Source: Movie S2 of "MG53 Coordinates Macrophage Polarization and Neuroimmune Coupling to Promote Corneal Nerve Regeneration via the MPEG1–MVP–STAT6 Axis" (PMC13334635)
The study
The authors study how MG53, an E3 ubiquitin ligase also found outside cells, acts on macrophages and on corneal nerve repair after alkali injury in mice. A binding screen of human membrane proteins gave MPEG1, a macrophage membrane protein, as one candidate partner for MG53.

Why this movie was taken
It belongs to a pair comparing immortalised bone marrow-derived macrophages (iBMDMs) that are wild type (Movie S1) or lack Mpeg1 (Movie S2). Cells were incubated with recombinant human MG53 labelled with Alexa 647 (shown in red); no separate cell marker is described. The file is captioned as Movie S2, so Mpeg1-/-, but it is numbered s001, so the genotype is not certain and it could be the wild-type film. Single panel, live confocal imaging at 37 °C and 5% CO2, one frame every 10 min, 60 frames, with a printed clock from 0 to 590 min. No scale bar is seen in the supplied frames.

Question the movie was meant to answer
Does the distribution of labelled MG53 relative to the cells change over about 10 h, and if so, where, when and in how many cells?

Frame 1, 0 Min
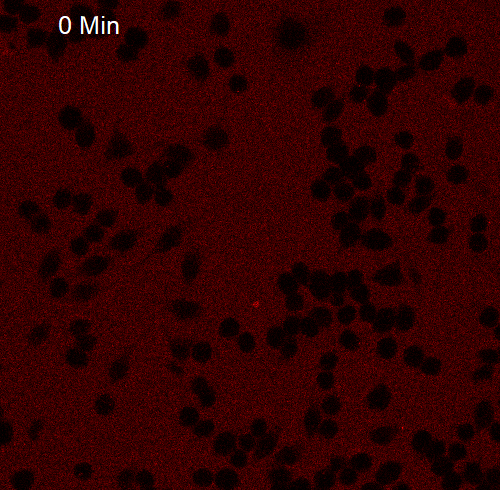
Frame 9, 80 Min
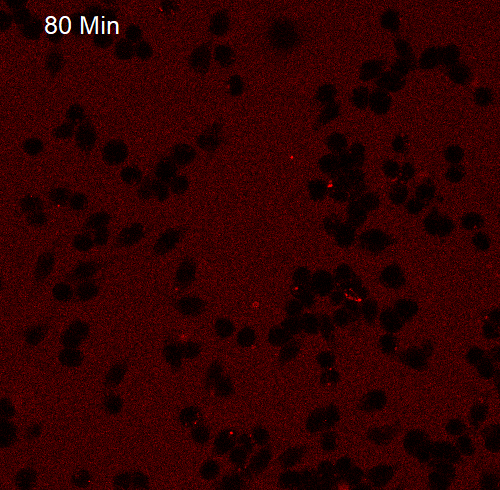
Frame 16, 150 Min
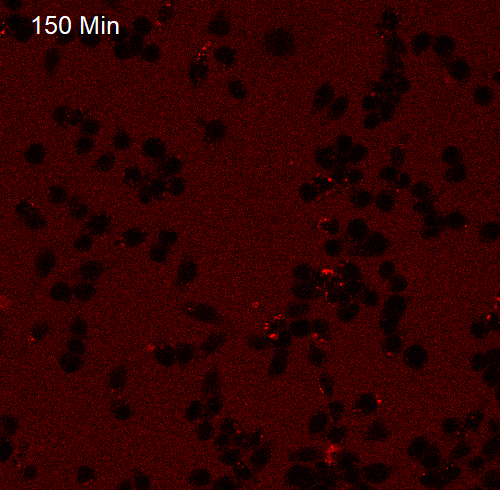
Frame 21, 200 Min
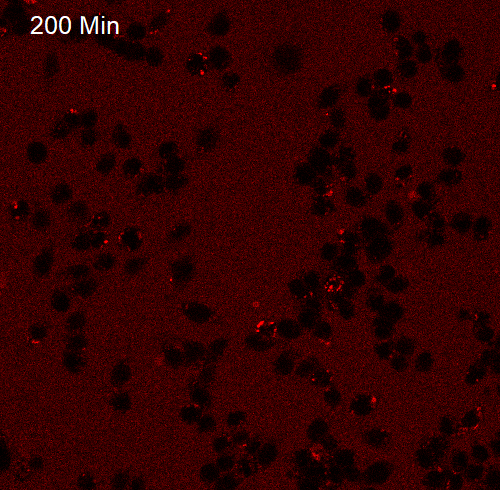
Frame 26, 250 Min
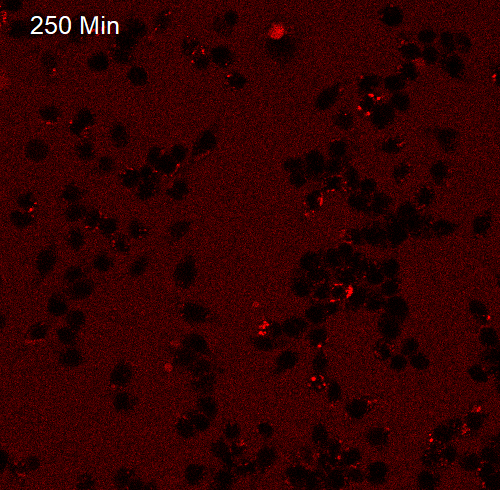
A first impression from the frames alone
Cells captioned Mpeg1-/- still gather MG53, but slowly and far less than the companion film. In this film MG53 goes from almost fully excluded at 0 min to puncta or caps on or in about 60% of cells by about 500 min, so some accumulation route works. The earlier measurement recorded in the notes put the companion's bright signal about 20 times higher at 150 and 590 min; the companion is not in these sheets. MPEG1 is known mainly as an endolysosomal pore-forming protein, so a gap this large would point to a role in surface capture, or in retention or slow breakdown of cargo, rather than only in endosome escape. The genotype is inferred from the caption, there is one film per genotype, and cell density and apparent size differ.

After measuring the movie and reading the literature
Cells lacking Mpeg1 still slowly collect MG53
In one film of macrophages labelled as lacking Mpeg1, bright MG53 spots appeared at 56 of 155 cells by 580 min against 30 of 34 in the single wild-type film, a difference the authors already report in words and pictures, and whose cause these two films cannot settle.

The tests that would name the cause (MPEG1 put back, a dextran control, a washout, more clones) cannot be run on these films, and each genotype has one film.

What is seen: macrophages labelled as lacking Mpeg1 start as dark holes in a bath of labelled MG53 and slowly gain bright spots, on or in the cell. Spots were found at 0 of 138 cells at 0 min, 9 of 138 at 150, 20 of 142 at 290, 52 of 158 at 500 and 56 of 155 at 580. A severe null beside the cells gave 6, 15, 15 and 28 of 200 at the last four times, so the rise is secure at 500 and 580 min but not by this count at 150 or 290. The first reader's 60% is one choice of cut-off; the range at 500 min is 24 to 72%.

The wild-type film loads earlier and more: 15 of 35 cells at 150 min and 30 of 34 at 580. Fig 7F confirms which film is which. Medium brightness and noise match, so signal was divided by medium. Wild type then exceeds the knockout about 10 to 12 times per field, 18 to 21 times per starting cell area and 29 to 34 times per starting cell. A common clipping level leaves 15 to 20 times per area. Among compact dark cores of matched size the gap is about 8 times from 270 min on, and among the roundest cells at 80-150 min only 1 of 31 wild-type cell-frames was loaded, no higher a fraction than in the knockout. Cell shape therefore goes with part of the difference.

One artefact was missed: the last knockout frame is brightened about 1.24 times, which inflates raw values at 590 min. It does not make the gap.

The knockout lags early and is still climbing at 580 min. Slow capture or entry fits better than loss after entry, but this is inference. Crowding does not predict load. The knockout is a cloned CRISPR line with smaller, rounder cells, so a line difference is a strong rival.

The paper already reports reduced uptake and proposes MPEG1 as a surface receptor, without counts or time course. The nearest outside work found less ovalbumin and dextran uptake and more acidification in perforin-2-null dendritic cells; another found normal saporin uptake and ovalbumin breakdown. Only the size and timing of the slow remainder are unstated; endothelial cells take up MG53 by caveolin and clathrin routes, a possible source.

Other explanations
1. General fall in macropinocytosis without Mpeg1 (0.25, counted inside the 0.55). For: dextran uptake also falls in perforin-2-null dendritic cells. Against: that loss is modest (38.8 to 28.4% for ovalbumin at pH 7.4), and saporin uptake was normal in another Mpeg1 knockout line.
2. Clone or culture state, such as spreading or activation (0.30). For: smaller, rounder, denser cells; cloned line; gap falls from about 20x to about 8x after matching size and shape; 1 of 31 roundest wild-type cell-frames loaded early. Against: matched cores still differ, 18 of 20 vs 95 of 294; crowding does not predict load.
3. Faster breakdown or poorer keeping of cargo (0.10). For: more acidification and breakdown in perforin-2-null dendritic cells. Against: no plateau in the knockout; ovalbumin breakdown normal in another study. No washout.
4. Engulfed clumps of labelled protein driving the wild-type signal (0.03). Clumps are present at 0 min, but 30 of 34 cells load.
5. Gain or display (0.02). Steps differ and frame 60 is stretched, but normalising and common clipping keep the gap.

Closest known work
PMC13334635 (source, opened): same films and same claim; no measurement and no comment on the remainder.
PMC13187254 (opened), the nearest outside paper: perforin-2 (Mpeg1) null dendritic cells take up less ovalbumin and dextran and acidify and degrade cargo more; surface perforin-2 drives repair-linked macropinocytosis. Covers both capture and breakdown arms of the reader's idea. Differs: dendritic cells, 15 min, no MG53, modest effect.
PMC7614779 (opened): Mpeg1 knockout dendritic cells take up saporin and break down ovalbumin normally but fail at escape. Opposite on uptake; other cargo and cells.
PMC11850094 (opened): rhMG53 enters endothelial cells by caveolin-1- and clathrin-dependent routes; wortmannin has little effect.
PMC8335693 (opened): rhMG53 enters HUVECs within 15 min, cholesterol-dependent.
PMC13631362 (abstract only): membrane anchor of perforin-2 needed for antigen escape; not uptake.
Left as new: only the numbers and timing of the slow remainder.

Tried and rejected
Raw thresholds and raw last-frame comparison: rejected, frame 60 is stretched about x1.24. Gain or clipping as the cause: rejected after normalising and a common ceiling. Giant cells as the whole cause: rejected, 5.6x per field remains. Crowding: no within-film relation. Swapped genotype: rejected by Fig 7F. First random control in the wild-type film hit bright cells (0.245); the repeated null also catches loaded cells in that film (46 of 200), so neither is used there. Size or shape as the whole cause: not rejected; matching reduces the gap and one early round-cell test found no difference in fraction. Size-only bins at 80-150 min still differed (31% of 105 vs 3% of 410 cell-frames at 270-389 px), but bright clumps in the wild type may be counted as cells.

